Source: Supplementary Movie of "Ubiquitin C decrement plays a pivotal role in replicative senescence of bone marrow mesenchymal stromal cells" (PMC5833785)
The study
The authors grow bone marrow stromal cells from three young adult donors through repeated passages, follow cell characteristics and gene expression, and test what changing the level of UBC does to the cells.

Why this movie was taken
It is the live imaging part of the UBC knockdown experiment. Three panels lie side by side, labelled in the frames: untreated cells (left), cells transfected with a negative-control siRNA that matches no target gene (NC-siRNA, middle), and cells transfected with siRNA against UBC (UBC-siRNA, right). The knockdown methods give third-passage cells and 100 nM siRNA with Lipofectamine RNAiMAX. Grey transmitted-light images with no fluorescent marker, from an automated inverted microscope at 37 °C and 5% CO2, at 200-fold magnification. The methods state one image every 15 min from 6 to 96 h after transfection. No clock or scale bar is visible in the frames supplied.

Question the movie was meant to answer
Does lowering UBC change the division, number, shape or attachment of these cells compared with the two controls, and if so, when?

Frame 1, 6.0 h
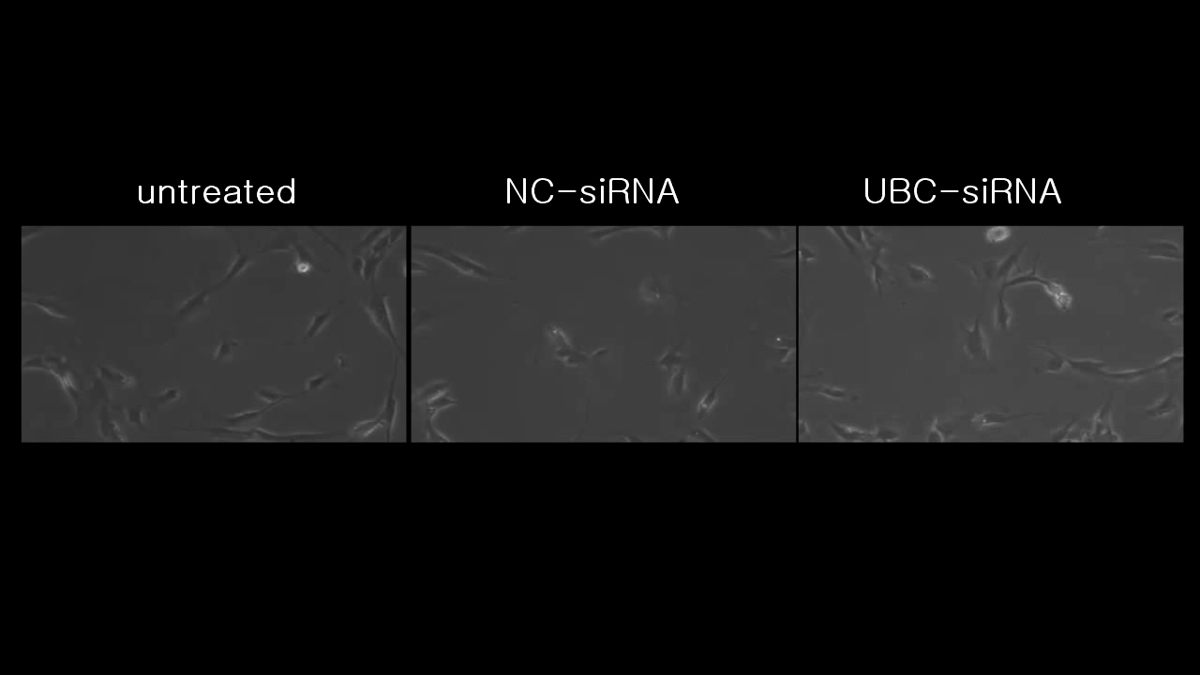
Bone marrow stromal cells are adherent, fibroblast-like cells: actin bundles anchored at focal adhesions hold them spread and let them crawl, and they typically loosen and round up to divide, then flatten again as two daughters. UBC encodes a chain of ubiquitin repeats that is cut into single ubiquitins, supplementing the supply from three other human ubiquitin genes. Ubiquitin marks proteins for the proteasome, including cyclins that must be destroyed for the cycle to advance, and also serves in signalling and stress responses. The siRNA should direct destruction of UBC mRNA, but existing ubiquitin is recycled, so any shortage would probably develop gradually.

At 6 h, most cells in all three cultures are attached, spindle-shaped or branched, and sparse, with open substrate to grow into. The NC-siRNA field starts with fewer cells, so each population is best judged against its own beginning. A compact, bright cell in the untreated culture and another at the upper edge of the UBC-siRNA field have rounded up, through mitosis or poor attachment; one frame cannot say which. In the close-up, a long, curved process leads to a bright, lumpy cell body, possibly retracting, dividing or stressed. Similar spreading elsewhere shows no clear UBC-specific effect yet.

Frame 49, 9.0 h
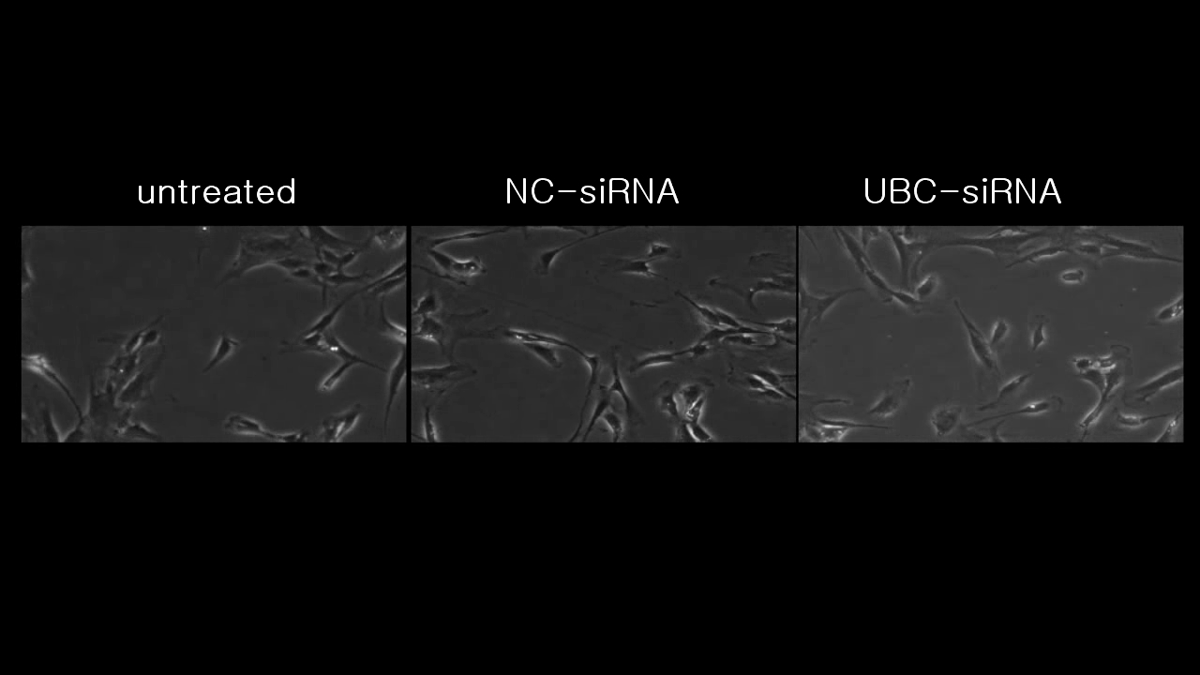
Cells in all three cultures are still rounding up and flattening again within about an hour, the timing expected of mitosis, and some can be seen to split. A UBC-siRNA cell is a bright ring at 6.9 h, two touching round bodies by 7.1 to 7.3 h and part of a row of elongated cells by 7.7 h, so at least one cell completes division after transfection. In the NC-siRNA close-up, a cell draws in and becomes a bright ring by 7 h, turns lumpy by 7.5 h, then gives way to a slender cell and a triangular neighbour, probably its daughters. Untreated cells round near 7.5 to 8 h and respread, and one at the edge of the field splits into two bright bodies at 8.6 h. Focal adhesions are probably dismantled and the cortex contracts for division, then adhesions re-form as the daughters spread.

The lumpy UBC-siRNA cell noted at 6 h had also lost its bright, compact form by 6.5 h, which argues against lasting stress. Existing ubiquitin and cell-cycle proteins probably still suffice.

Contrast sharpens in both controls around 8 h and has only begun to do so in UBC-siRNA, so apparent crowding is not yet proof of proliferation, and the sparse NC-siRNA start may be partly poor visibility.

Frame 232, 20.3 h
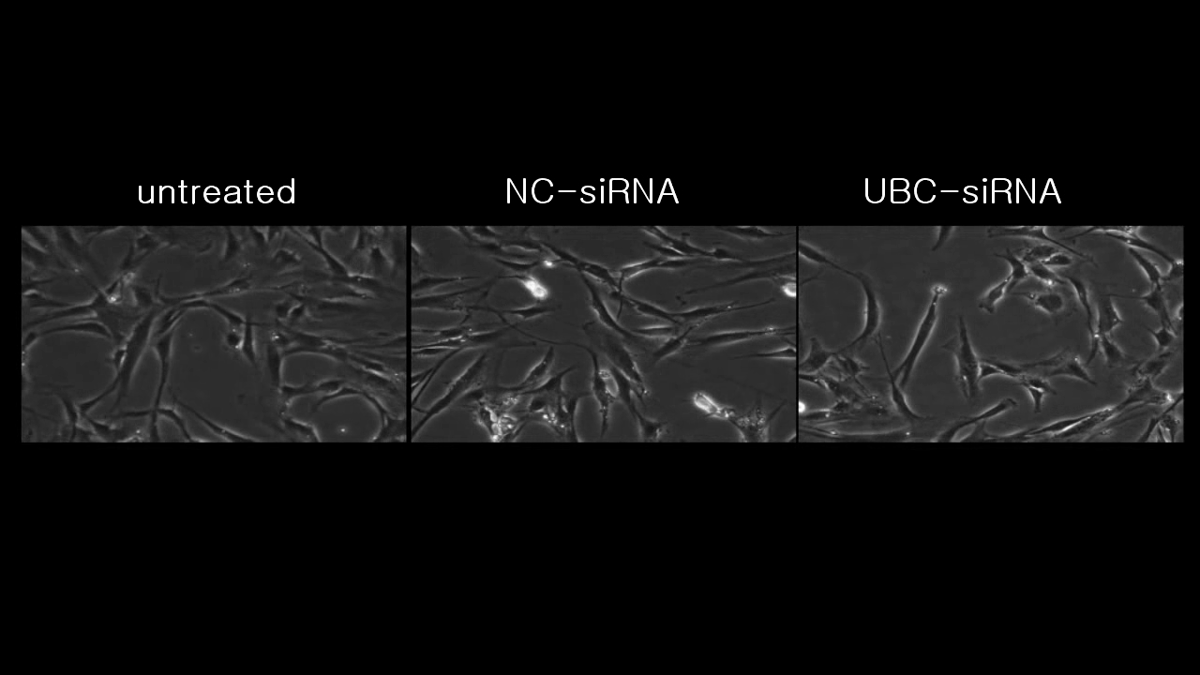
All three cultures have become more crowded between 9 and 20 h, so UBC-siRNA has not visibly stopped population growth, although its contrast sharpens until about 11 h and part of its gain is visibility. Untreated cells show the gain best, filling open substrate with long, interlocking processes; division and migration into view probably both contribute. Controls divide repeatedly: three NC-siRNA cells round up at 12.7 to 13 h and respread within about an hour, one after parting into two bright bodies, and untreated cells split in this way at least five times. UBC-siRNA cells do it less, with one clear rounding in the field and one at its edge, though one small field could miss others.

That UBC-siRNA cell is a bright oval from 15.8 to 16.4 h, flattens, contracts again near 18 h and has spread into elongated cells by 19 h. A slow or turbulent division, or reversible contraction beside a neighbour, fits better than death. A granular, blebbed patch persists low in the NC-siRNA field, more suggestive of stressed or dying cells, perhaps from transfection.

One UBC-siRNA cell stretches into a long spindle by 16.5 h, then withdraws its upper end into a bright knob, probably releasing adhesions there, as migrating cells do. By 20.3 h this culture has only slightly more open substrate than the controls.

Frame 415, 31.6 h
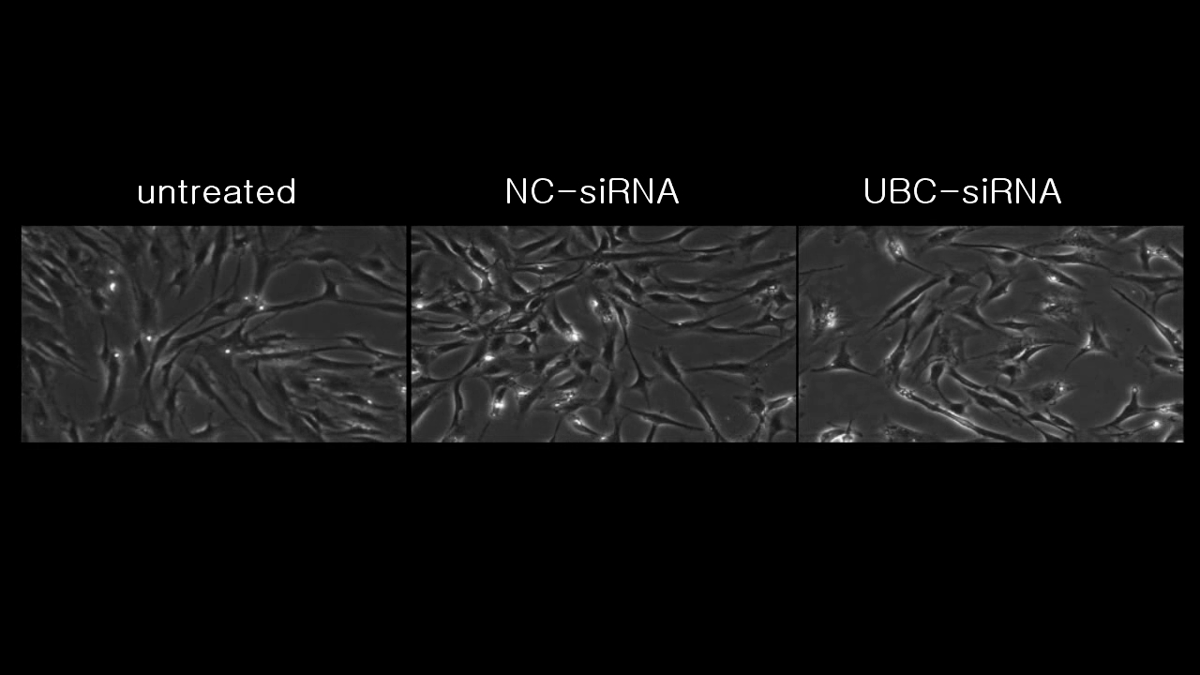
UBC-siRNA cells pass through a burst of divisions and then show no more, while both controls go on filling their substrate. Five UBC-siRNA cells ball up between 21 and 26 h. At least three become two bright bodies within about an hour and flatten into separate cells, so they can still complete cytokinesis and the gap seen at 20.3 h was not a lasting arrest. From about 26.5 to 31.6 h I see no cell in this field repeat that sequence, whereas untreated cells split near 28 and 29 h and NC-siRNA cells several times up to 31.4 h. Fewer cells entering mitosis is therefore possible, though the numbers are small.

Untreated cells pack into aligned streams, probably steered by contact with neighbours as free substrate runs out. NC-siRNA cells also fill much of their open ground; the bright, two-lobed cell at 20.3 h becomes a spindle and a triangular cell, plausible daughters. UBC-siRNA cells move into their central gap but remain the sparsest, and the difference in open ground is clear from about 24 h.

Two granular UBC-siRNA cells, one broad and rounded, persist from about 24 h or before to 31.6 h, far longer than mitosis. They may be stressed or accumulating vesicles, perhaps as protein turnover falters, but a similar granular cell persists in NC-siRNA, so transfection stress could explain them.

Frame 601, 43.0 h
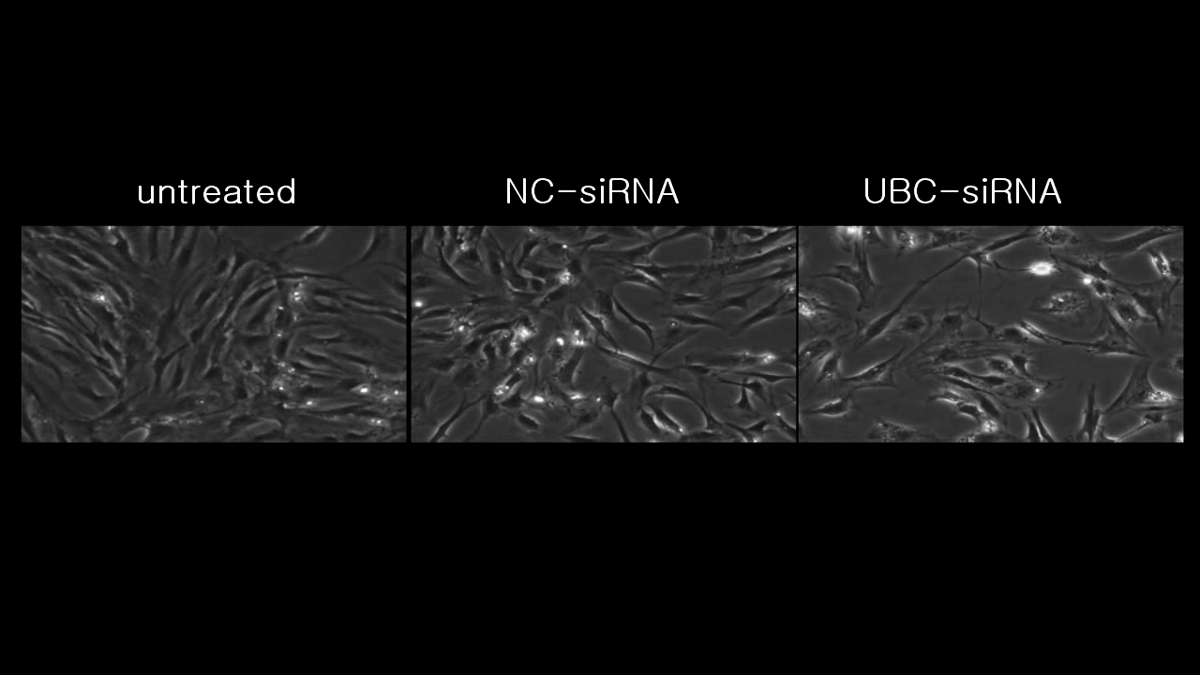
The three cultures now diverge more clearly: untreated cells keep closing their gaps, while UBC-siRNA cells leave broad substrate unoccupied. Untreated cells narrow an oval gap from about 37 h and cover it by 43 h. Several of them round up, part into two bright bodies and flatten, for instance near 33.5 and 38.4 h, so mitosis continues. NC-siRNA cells stay crowded with no such split standing out in this interval, and bright, granular material accumulates among them, so transfection probably does cause some stress or death.

UBC-siRNA cells show no recognisable division either, although they have room. Because NC-siRNA also pauses, this alone does not prove a UBC effect. UBC-siRNA cells thin out above the centre, where a few long processes span bare substrate, and several central cells look broader and more granular. The rounded granular cell swells a large, clear, dark-rimmed space at its margin at 41.0 h, which shrinks away by 43 h; a fluid-filled vacuole or bleb is likely, so the cell is probably alive. Near it, a bright mass remains from about 35 h and is a compact oval at 43 h that still trails a thin process, too long for ordinary mitosis; a contracted but tethered cell, or a dying one, could explain it. Ubiquitin shortage may be slowing division or the clearing of damaged proteins, but reduced division, cell loss and migration cannot yet be separated.

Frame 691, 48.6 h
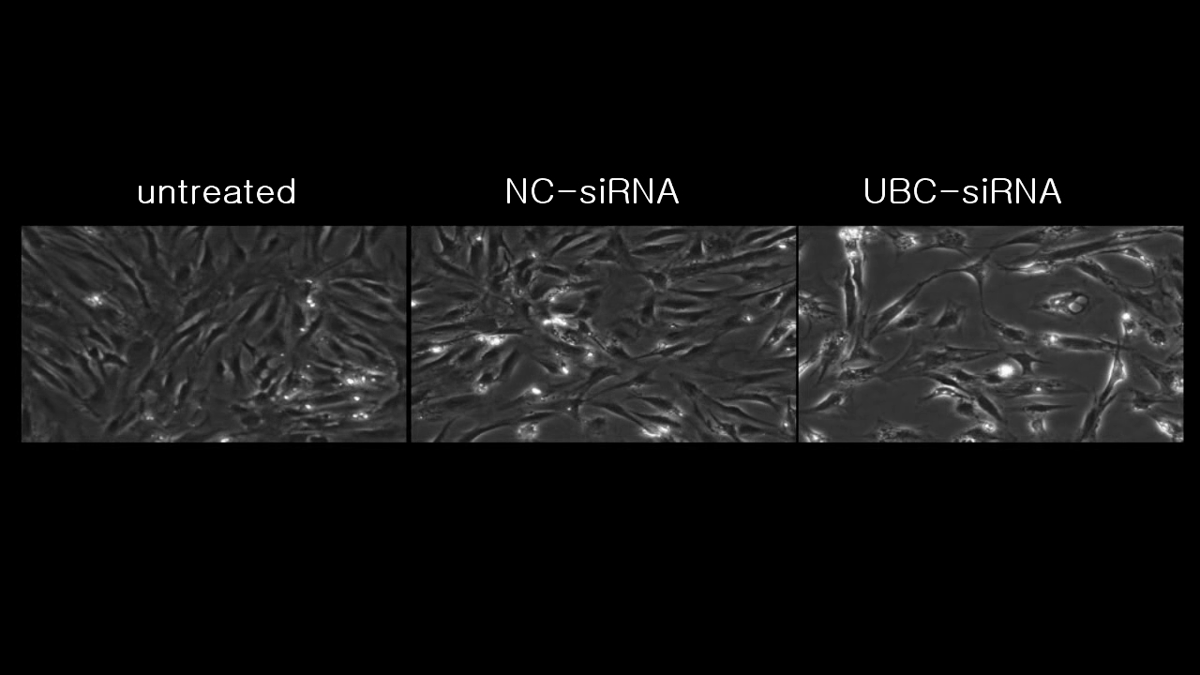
UBC-siRNA cells now seem to be losing spread area per cell as well as accumulating slowly. Several become narrow, bright-edged spindles, especially at the upper left and right, suggesting that they stand taller and hold less substrate as adhesions or cytoskeletal tension change. The long-lived bright mass broadens into a granular form by 44.9 h and flattens into an elongated body at the same place by about 48 h, with its thin process still attached. It was therefore a contracted cell that respread, not one locked in mitosis or dying. The nearby granular cell swells clear spaces again from about 47 h, two side by side at 48.6 h, so its fluid handling is disturbed repeatedly, favouring stress over mitosis. Another compact, bright cell appears only at 48.6 h, too recently to interpret.

Untreated cells are close to confluent. NC-siRNA cells pull apart and re-cover gaps; one is round and bright from 46.4 to 46.9 h and loses that form by 47.1 h, consistent with mitosis. Transfection alone therefore does not explain the sparse UBC-siRNA culture. Lower UBC is the likely cause of poorer growth and adhesion, though the primary defect is unresolved.

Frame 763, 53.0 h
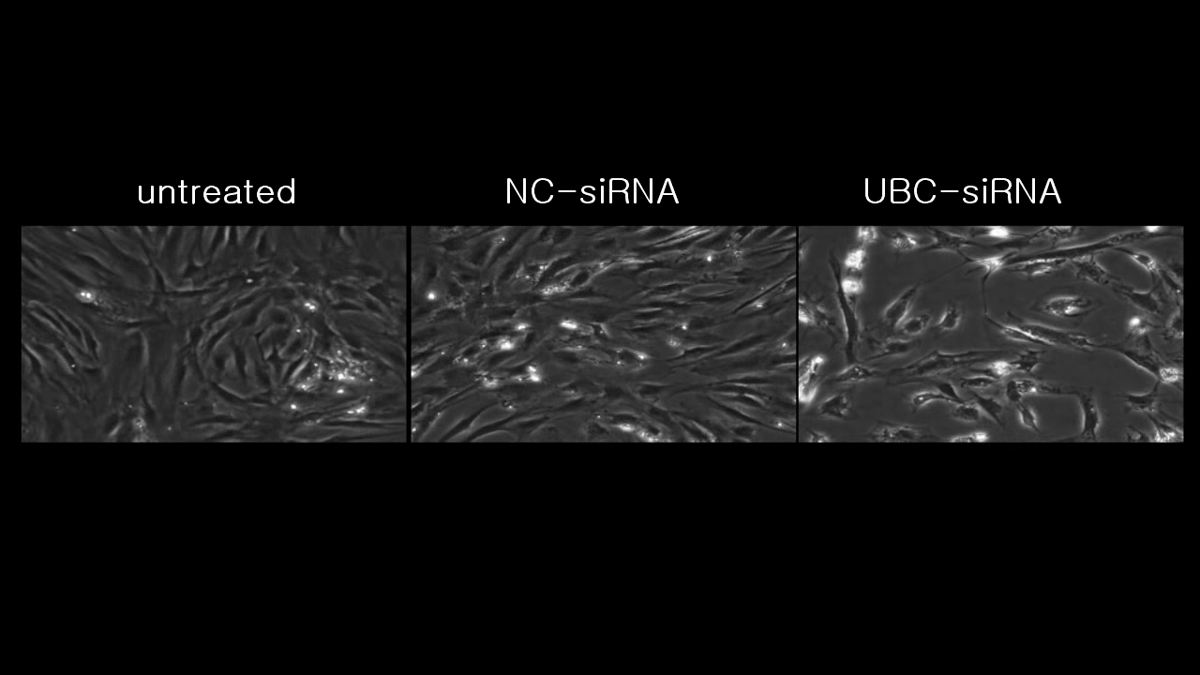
UBC-siRNA cells are now giving up adhesions in different ways, some reversibly. The right-hand spindle releases its upper end, becoming bright and compact by about 50 h, while a dark, attached cell remains below; contraction is probably outrunning weakened adhesion. At the upper left, a bright spindle region breaks into rounded lumps that persist to 53 h. The compact cell new at 48.6 h stays bright until at least 52.3 h, then turns lumpy, too long for the roughly hour-long rounding seen earlier; mitotic delay or death is likelier.

The long-lived granular cell holds clear vacuoles that swell by 49.3 h, collapse, then swell again as one at 51.6 h before shrinking. It is therefore alive and moving fluid, perhaps through disturbed endosomal trafficking, which depends partly on ubiquitin.

Untreated cells now curl into a whorl, and NC-siRNA cells close their central gap into aligned sheets, so both controls keep firm, crowded attachment.

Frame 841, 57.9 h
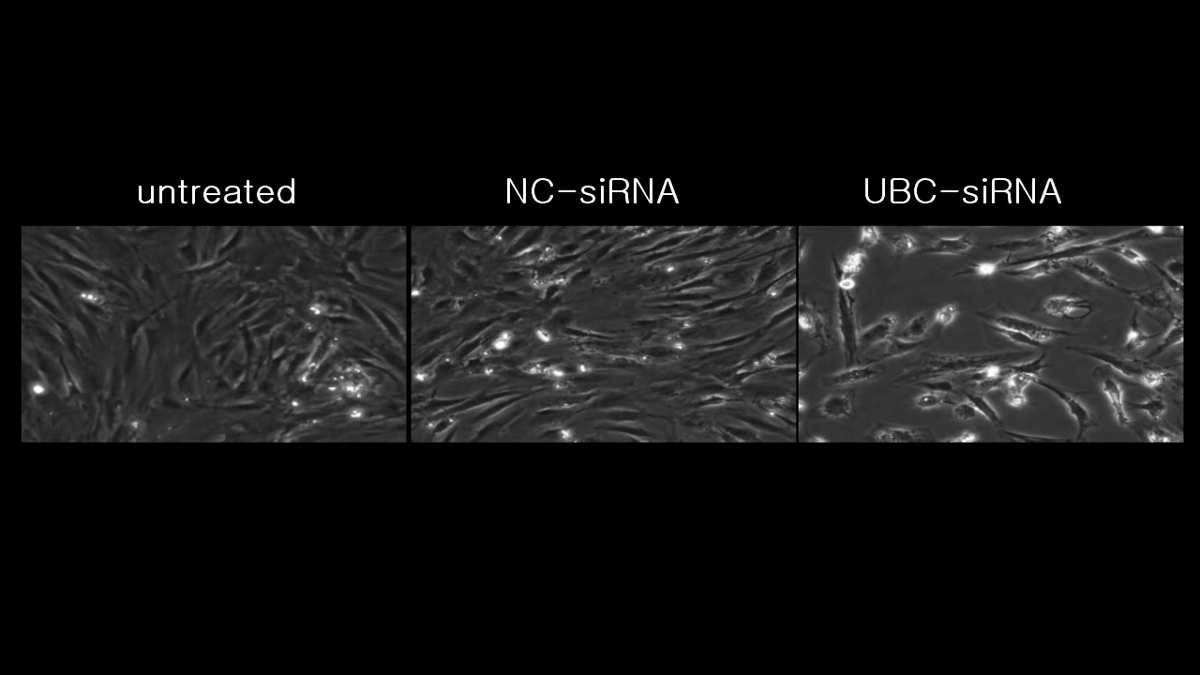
UBC-siRNA cells are losing footholds and links to one another, yet the survivors still crawl. The thin bridge between the central spindle and its right-hand neighbour parts by 53.8 h; the neighbour draws back, then sends a tapered process into the gap from about 55 h. Another cell enters from below with a broad, thin front, probably an actin-driven lamellipodium, and its body narrows behind it. Motility therefore persists, so sparse coverage is not simply failed migration. In the lower cluster, a slender cell shortens by 54.6 h and stays compact and granular, while an angled neighbour straightens, suggesting contraction against fewer anchors.

The granular cell's vacuole enlarges by 54.6 h and stays large, with modest fluctuations, unlike its earlier collapses; fluid uptake or membrane traffic may now be less well balanced. The upper-left lumps also persist, favouring lasting damage over division.

Untreated cells keep their whorl and NC-siRNA cells their aligned sheet, although both contain bright cells or debris. UBC knockdown more likely weakens attachment and survival than halts movement.

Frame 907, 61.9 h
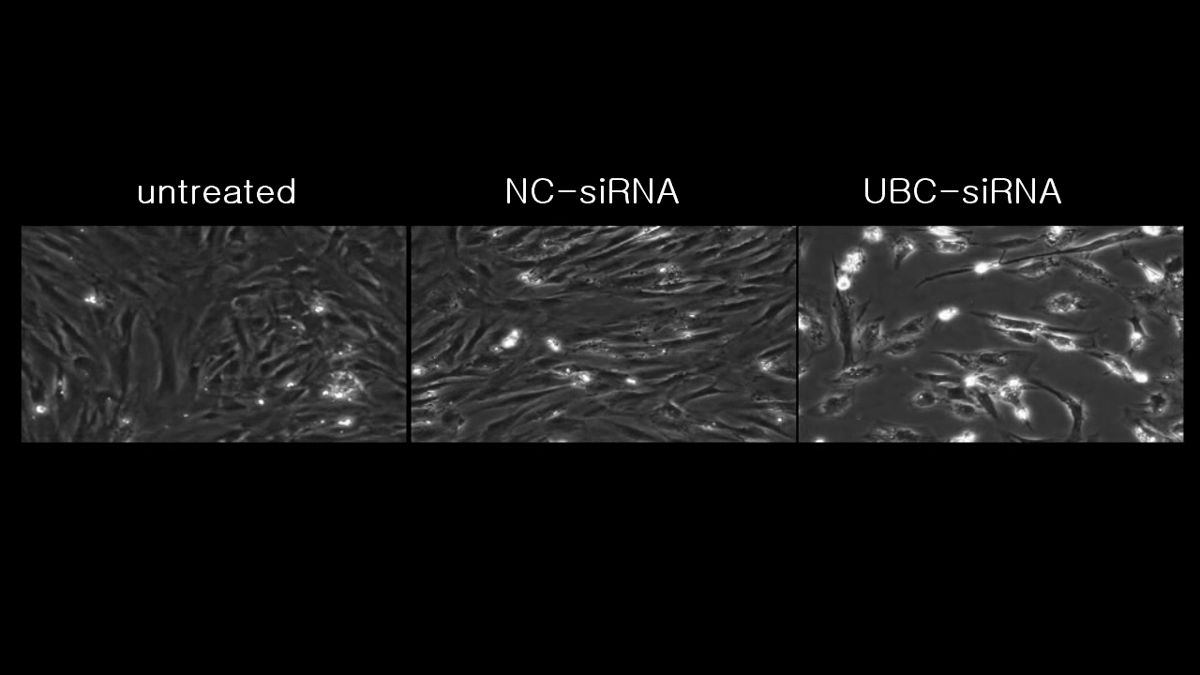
UBC-siRNA cells can still polarise, crawl and respread, even as others around them shrink. The cell that entered from below keeps its thin front attached while its rear lets go. Its body pulls into a bright, compact mass by 59.2 h, advances behind that front until about 61 h, then flattens into a spindle beside the central cells by 61.9 h. This one directed rounding is better explained by rear detachment and actomyosin contraction than by mitosis, since I see no second cell. Actin protrusion and new adhesions therefore still work here, and rounding alone does not mean death.

The right-hand neighbour narrows and gathers towards a bright knob at its lower end, probably losing anchorage. A granular central cell becomes small and bright by 60.6 h and remains so, possibly dying. The vacuolated cell's clear space breaks into slender pockets and is gone by about 61 h, so its swelling was still reversible.

Untreated and NC-siRNA cells keep their crowded sheets with little net change.

